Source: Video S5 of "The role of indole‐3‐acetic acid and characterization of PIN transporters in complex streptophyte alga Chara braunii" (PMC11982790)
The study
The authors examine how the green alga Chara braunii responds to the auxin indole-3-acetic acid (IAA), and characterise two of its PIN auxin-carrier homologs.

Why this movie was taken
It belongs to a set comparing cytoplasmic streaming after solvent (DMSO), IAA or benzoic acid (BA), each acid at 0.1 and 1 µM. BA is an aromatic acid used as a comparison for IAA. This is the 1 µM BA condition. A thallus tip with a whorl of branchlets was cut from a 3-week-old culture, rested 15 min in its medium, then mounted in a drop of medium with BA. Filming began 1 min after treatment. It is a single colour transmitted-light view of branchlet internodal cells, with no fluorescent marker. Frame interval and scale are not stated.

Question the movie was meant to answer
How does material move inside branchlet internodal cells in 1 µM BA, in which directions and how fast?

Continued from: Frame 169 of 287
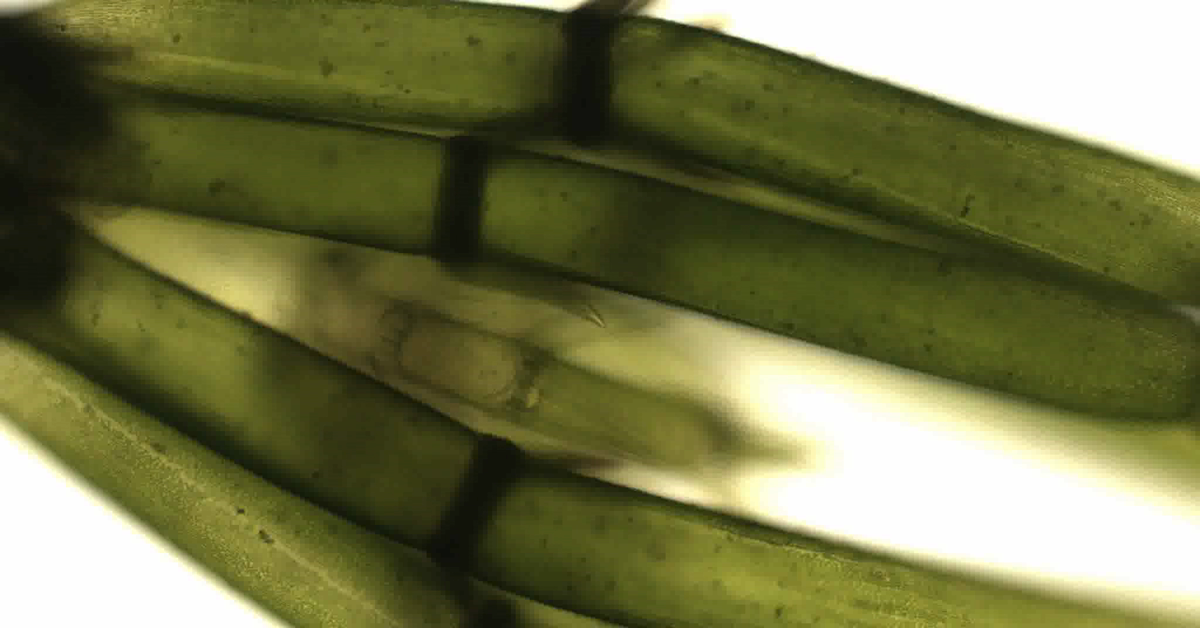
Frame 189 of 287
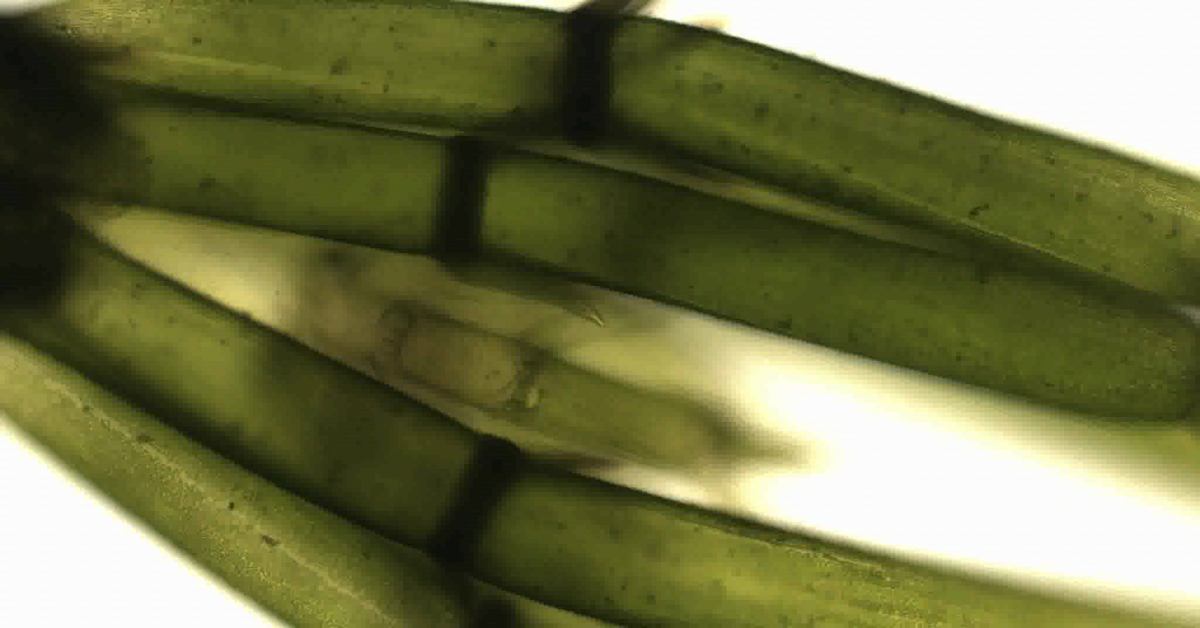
Opposing flow beside the outermost internode's pale stripe is now better supported in 1 µM BA. The dark rear clump, whose earlier shift away from the stem node was small, keeps moving that way in steady steps, while the fragments ahead of it advance stemward and the gaps widen. Continued divergence is hard to explain by lag or tethering, so the stripe probably is a neutral line between oppositely polarised actin tracks.

The uppermost outer internode behaves the same way beside its pale line. The slanted clump tilts further over and shifts outward as a whole, its upper end farther than its lower, while the small speck nearer the stem node creeps stemward and a dark pair beyond the line travels stemward by about a fifth of the cell's width. Inclusions nearer the outer flank move outward by a quarter to a third.

Other loops persist: the second branchlet's basal clump creeps stemward, and the uppermost basal internode carries inclusions outward across its face and stemward near its inner flank, each by about a fifth of its width.

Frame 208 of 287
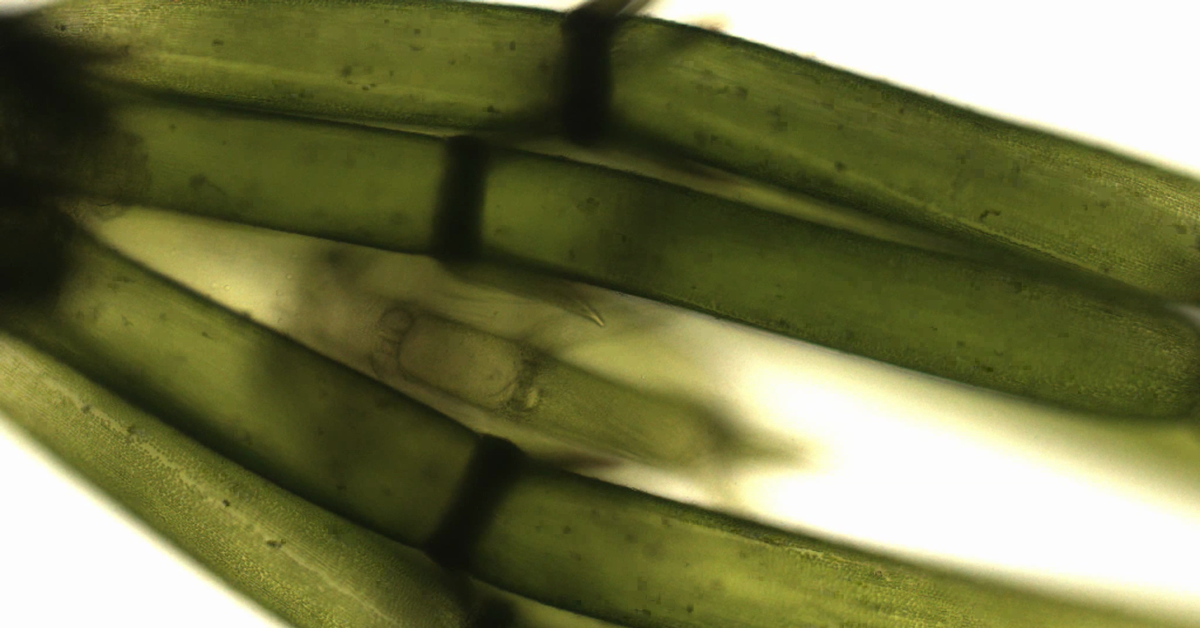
Fixed cortical tracks and moving endoplasm are both clear in this interval, and streaming in 1 µM BA continues without visible slowing. As compression eases, the chloroplasts near the outer flanks resolve as a stationary, fine-grained layer, partly in lengthwise rows, while inclusions move past. In characean cells generally, actin bundles run along such rows, so an intact layer fits the stable flow directions here.

The outermost internode again supports a neutral line: the rear clump shifts slightly farther from the stem node as the fragments ahead advance stemward, widening the gaps. In the uppermost outer internode, the clump beside the pale line creeps outward and lies flatter along the cell, while the small speck nearer the stem node creeps stemward and a dark pair beyond the line keeps travelling stemward. Bodies moving apart on the two sides of the line fit opposing streams.

The second branchlet's outer internode is now better sampled. Inclusions on opposite sides of its visible face both travel outward, by roughly a fifth of the cell's width, so this face views mainly one stream, with most of the return out of view.

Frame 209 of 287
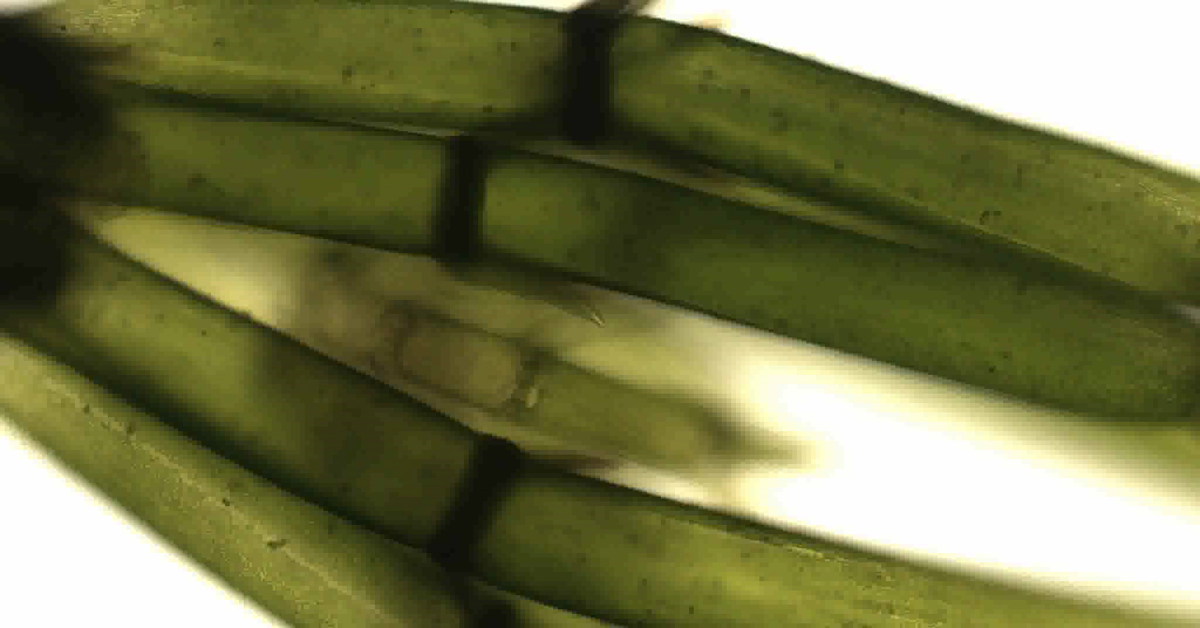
The internodes keep streaming across this single-frame step. Inclusions in all branchlets jump by about 2% of the cell's width, each along its own stream, as the redraw releases a picture that compression had been holding; it is neither a pause nor a surge in BA. The outermost internode's fragments keep their order along the pale stripe.

The chloroplast layers lose their fine grain all at once in every branchlet, and so does the inner axis. This is another compression refresh, not chloroplast damage or rearrangement. Faint inclusions near the stem node blur out with it, so their fading does not mean they have been carried away.

The sharper preceding frame adds structural evidence: in the outermost internode, individual chloroplasts border the pale stripe, while the stripe itself appears free of them. That is the anatomy of a characean neutral line (PMC4493373), and it agrees with the opposing displacements already seen there. Actin polarity itself remains inferred.

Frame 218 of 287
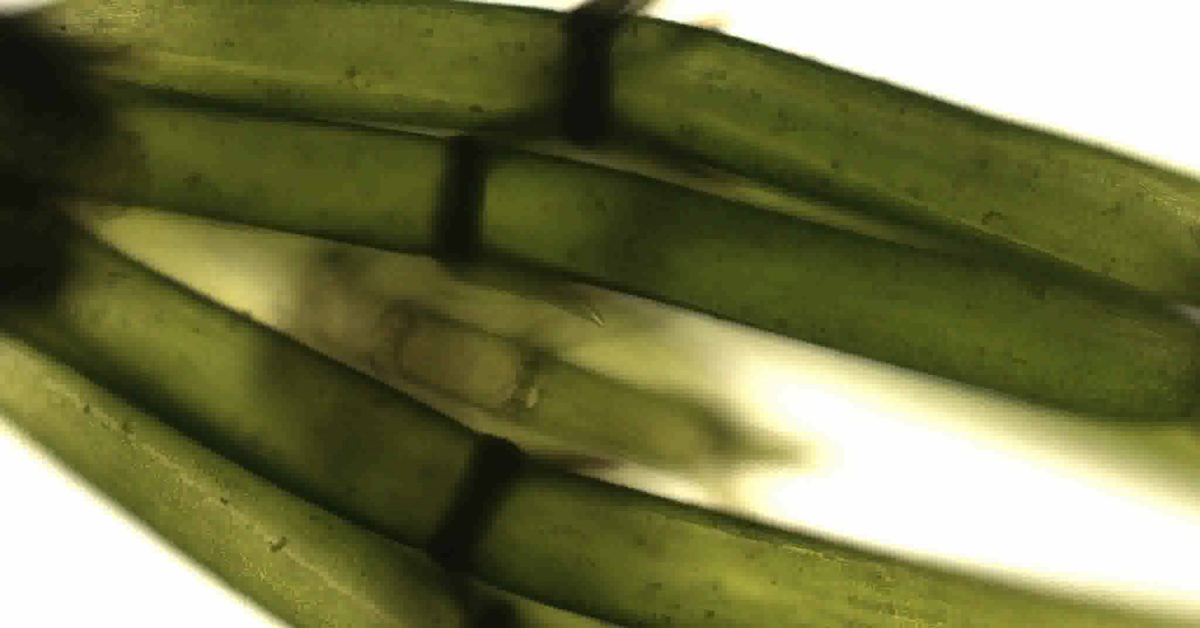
Most internodes appear almost still here because compression holds much of the picture, so this interval cannot show stalling or slowing in 1 µM BA. Where inclusions are redrawn, they move the right way: those across the uppermost outer internode go outward by nearly a tenth of the cell's width, and some near the uppermost basal internode's inner flank go stemward.

In the outermost internode, the fragments ahead of the rear clump edge stemward and the rear clump hardly shifts. The step is small but does not contradict the earlier divergence across the neutral line.

In the uppermost outer internode, the looped aggregate beside the pale line changes outline a little, which the poor image detail cannot settle as stretching. Inclusions in the second branchlet's outer internode and the lower branchlet's basal internode mostly hold position, as a frozen image would leave them.

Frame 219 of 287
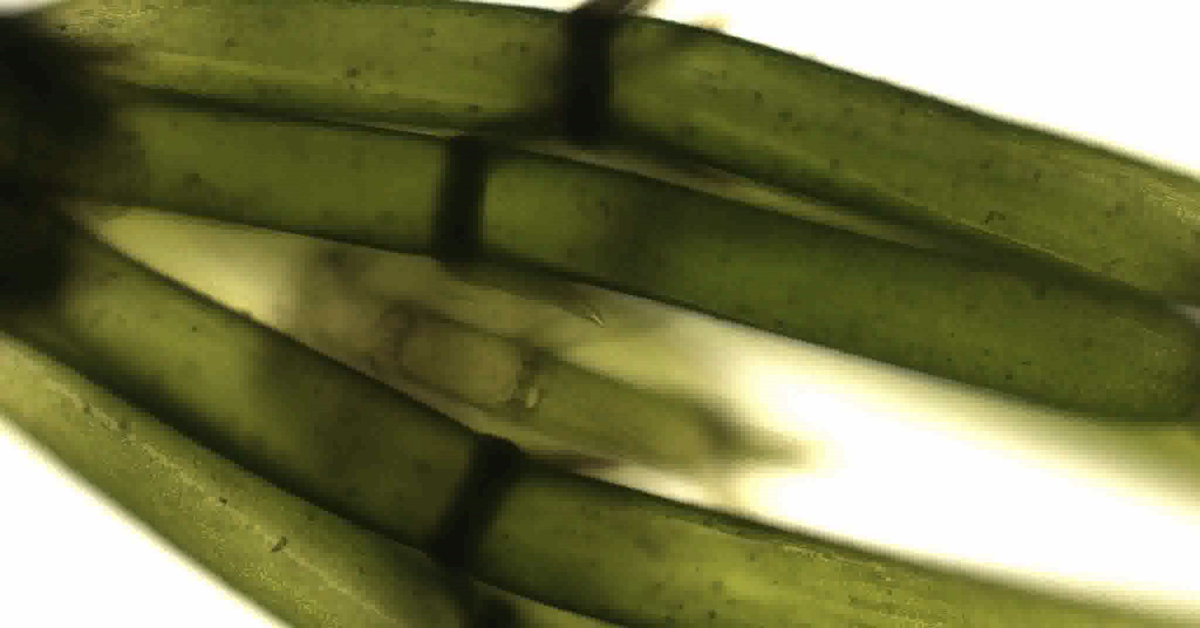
The internodes show their streaming again as the picture is redrawn. In this single frame, inclusions in most cells followed step along their own stream by about 2% of the cell's width, outward in the uppermost and second branchlets' outer internodes and stemward in the lower branchlet's basal one. The held picture catches up, which shows that the preceding stillness was not a pause in BA.

Chloroplast grain and small inclusions sharpen together in all branchlets, marking a compression refresh, not recovery of the chloroplasts or arrival of new material. The pale stripe again stands out as a narrow gap in the granular chloroplast layer, supporting its identity as a neutral line.

The looped aggregate in the uppermost outer internode now looks like a loose cluster of small grains, so its loop shape was probably at least partly compression and is poor evidence for stretching by uneven flow. The rear clump in the outermost internode, by contrast, keeps its compact, curved form, as expected of a cohesive inclusion.

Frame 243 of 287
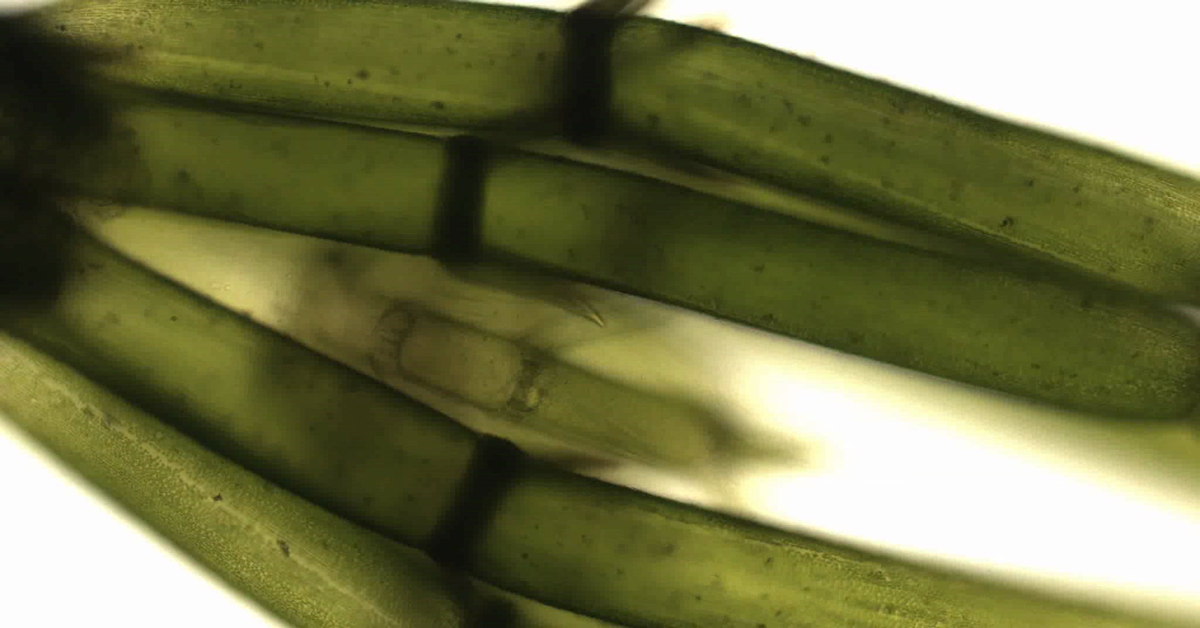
The outermost internode now shows a rotation that matches its opposing streams, strengthening the neutral-line reading in 1 µM BA. The rear clump turns steadily through upright: its end facing the lower branchlet swings stemward, the end toward the outer flank swings away. The clump as a whole shifts slightly away from the stem node, while the small dark fragment ahead creeps stemward. The turn is in the sense that opposite flows on those sides should produce, so shear probably drives both rotation and divergence.

In the lower branchlet's basal internode, an inclusion travels stemward in even steps, by about a sixth of the cell's width. In the uppermost branchlet, the outer internode's granular cluster and the basal internode's clump both move outward by roughly a tenth of a cell width. The second branchlet's basal clump still creeps stemward. These unchanged directions and the intact chloroplast layer give no sign of stalling or of disrupted actin tracks.

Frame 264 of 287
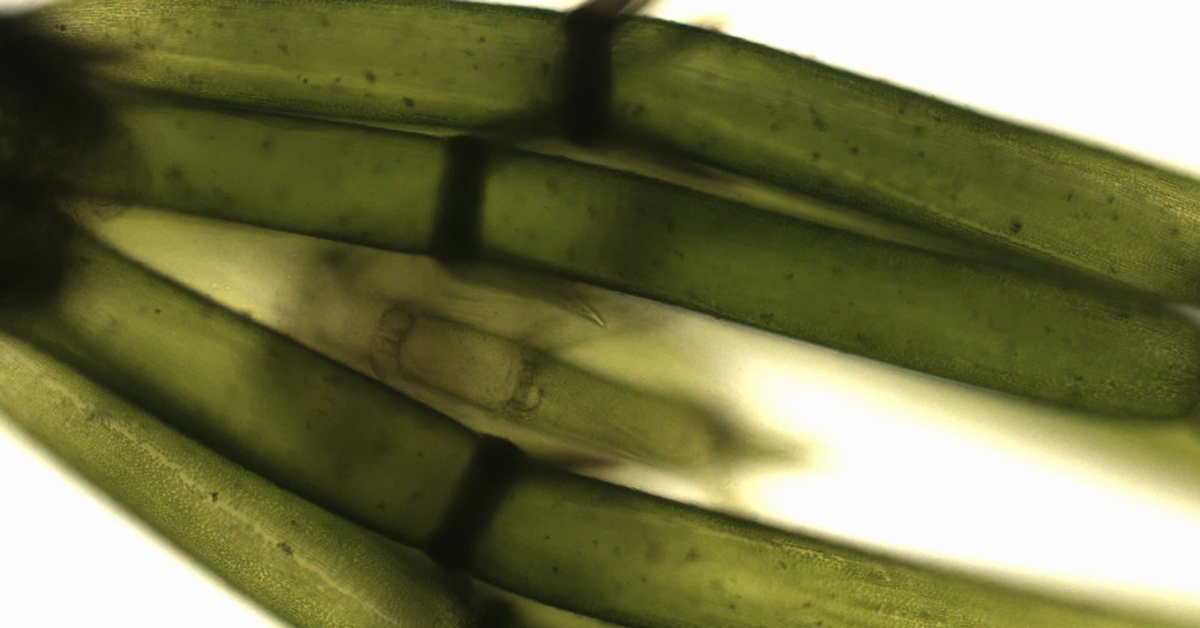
The outermost internode keeps its opposing streams in 1 µM BA, with the pale stripe between them. The rear clump shifts only slightly farther from the stem node, while the small dark fragment edges stemward and the paler material ahead of it advances several times farther. The rear clump also seems to continue its turn, now lying closer to the stripe's direction, as shear would align an elongated body. The paler leading pieces look less separate by the end, so neighbouring fragments may overlap or regroup as well as spread.

Elsewhere the loops hold their directions. A dark inclusion in the lower branchlet's basal internode moves stemward in even steps by about an eighth of the cell's width, and a fainter one nearby hardly moves, so flow there is also uneven across position or depth. The uppermost outer internode's granular cluster creeps outward, slightly less than a tenth of a width, while the second branchlet's basal clump edges stemward. Such persistence suggests intact, fixed actin polarity, but cannot exclude a modest speed effect.

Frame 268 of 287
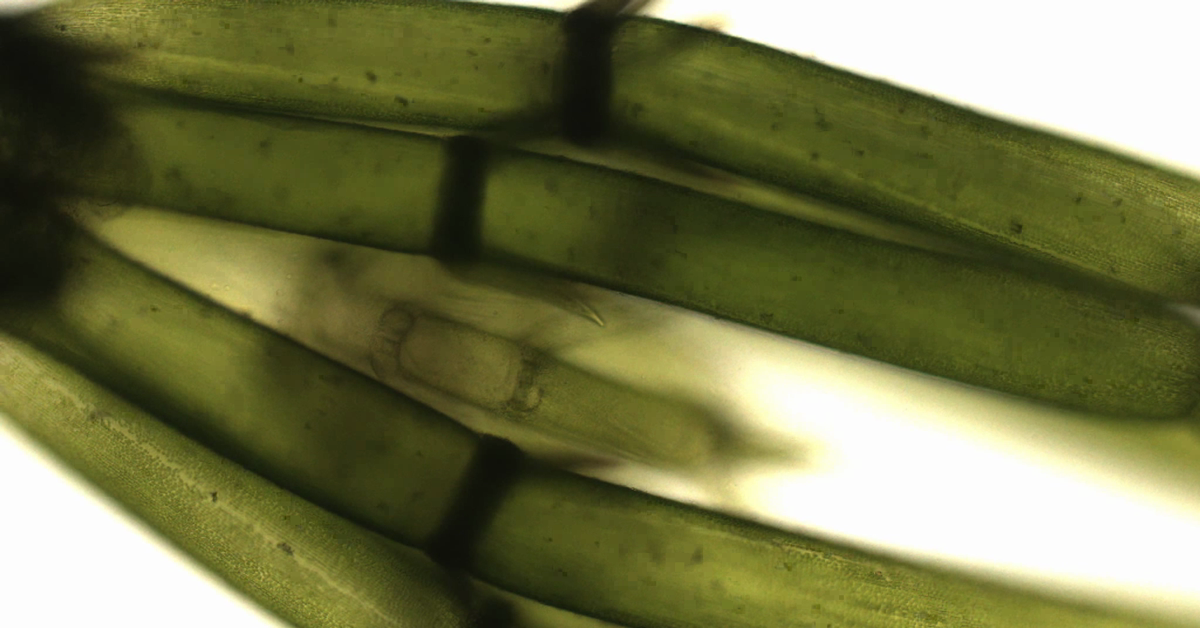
The uppermost branchlet's outer internode keeps its uneven flow in 1 µM BA, and even this four-frame step shows it. Several inclusions toward the outer flank and across the mid-face travel steadily away from the stem node, by a few hundredths of the cell's width. This is close to what the earlier pace of a quarter to a third of a width per twenty frames predicts. The dark clump beside the pale line stays in place. Its squarer outline is only compression, so it gives no evidence of further turning. Moving and nearly still bodies in one cell fit flow that falls off toward the neutral line; the step is too short to follow the return stream beyond it securely.

A faint inclusion in the second branchlet's outer internode also drifts outward, again supporting an outward stream on that face. The outermost internode's fragments show no measurable change, as expected for slow material over so short a step. Actin–myosin transport therefore probably continues without stalling.

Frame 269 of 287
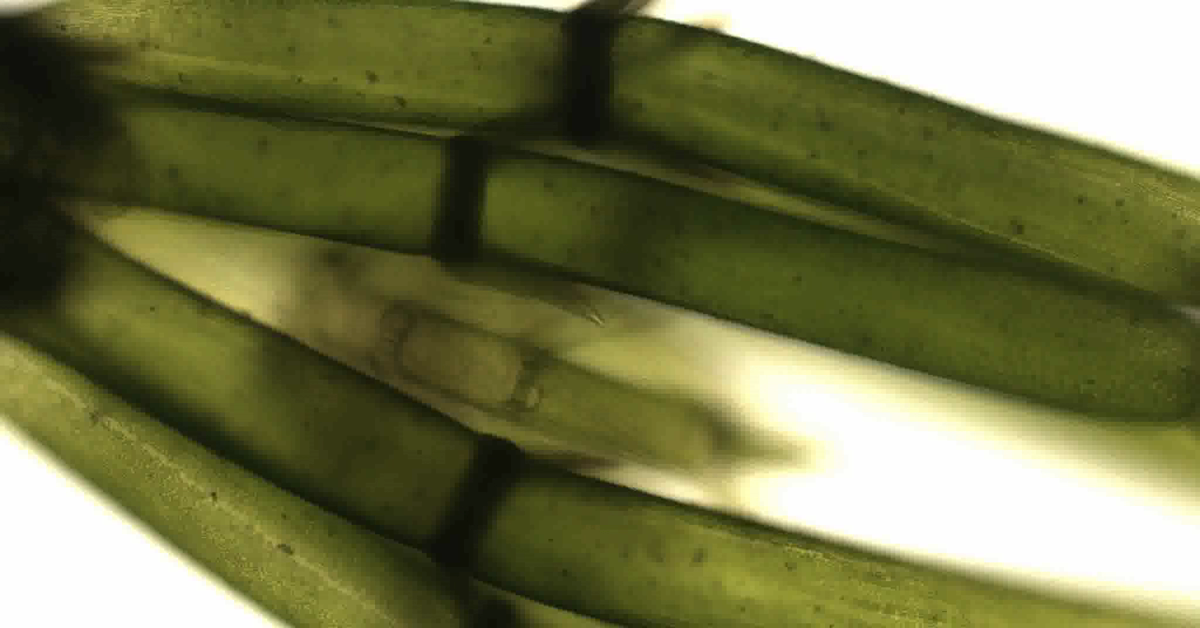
The internodes keep streaming across this single-frame step. Inclusions in most cells followed move about twice their usual advance per frame along their own stream, because the redraw releases a picture that compression had held; it is neither a pause nor a surge in BA. In the outermost internode, the rear clump, the small dark fragment and the paler material ahead keep their order along the pale stripe.

Chloroplast grain and faint inclusions blur together in every branchlet and in the inner axis, marking another compression refresh and not pigment loss or chloroplast movement.

The sharper preceding frame adds structure: in the outermost internode, chloroplasts form orderly files running roughly along the stripe on both sides, with an uneven chloroplast edge where it begins. In characean cells generally, actin bundles follow such files, so this cell probably retains parallel tracks flanking its neutral line. Their opposite polarity is still inferred from the diverging fragments and the opposed streams on its two flanks.

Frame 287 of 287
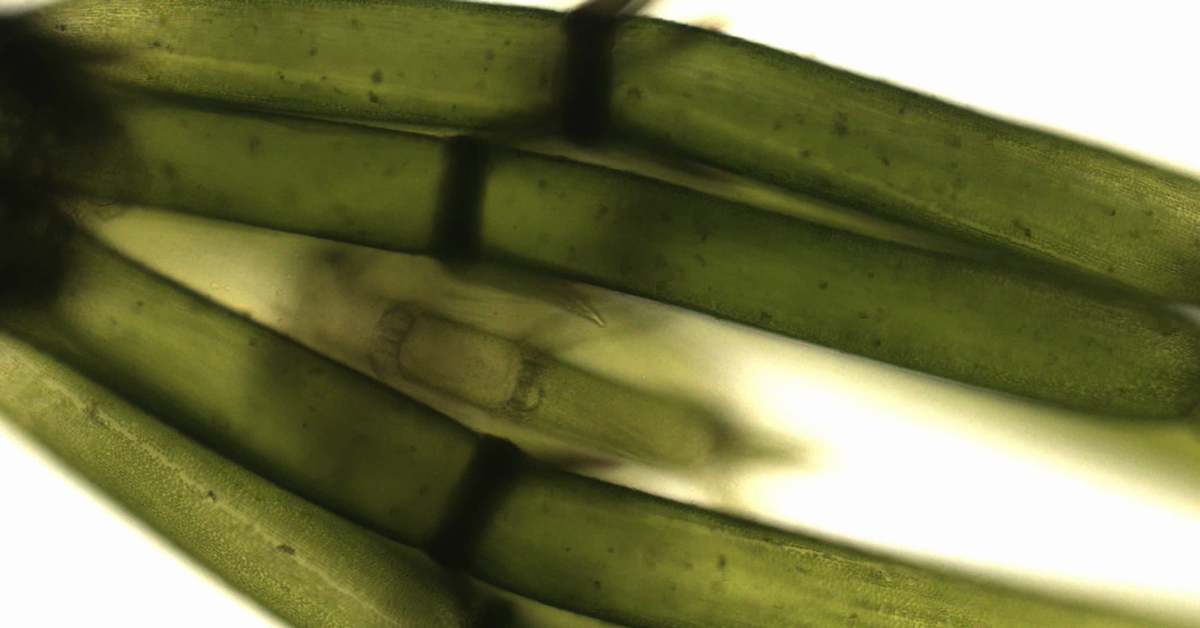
The internodes are still streaming in 1 µM BA at the end of the recording, with no stall or reversal of direction in any cell followed. In the uppermost outer internode, inclusions move away from the stem node by about a fifth of the cell's width, near their earlier pace, while the dark clump beside the pale line moves outward less than half as far. The small speck near the pale line edges stemward. In the uppermost basal internode, the outward and stemward arms both persist. The lower branchlet's basal internode carries an inclusion stemward in even steps by about a tenth of a width. Its outer internode carries many inclusions outward, as it has throughout, by about a fifth of the cell's width. The second branchlet's basal clump keeps creeping stemward, more slowly than at first.

In the outermost internode, the small dark fragment edges stemward and the rear clump stays put while turning closer to the stripe's direction. The pale stripe again appears free of chloroplasts between intact files.

Stable directions and spatially graded speeds suggest that actin tracks and myosin-driven transport persist. A modest BA effect on speed remains untested without scale, frame interval and the DMSO control.

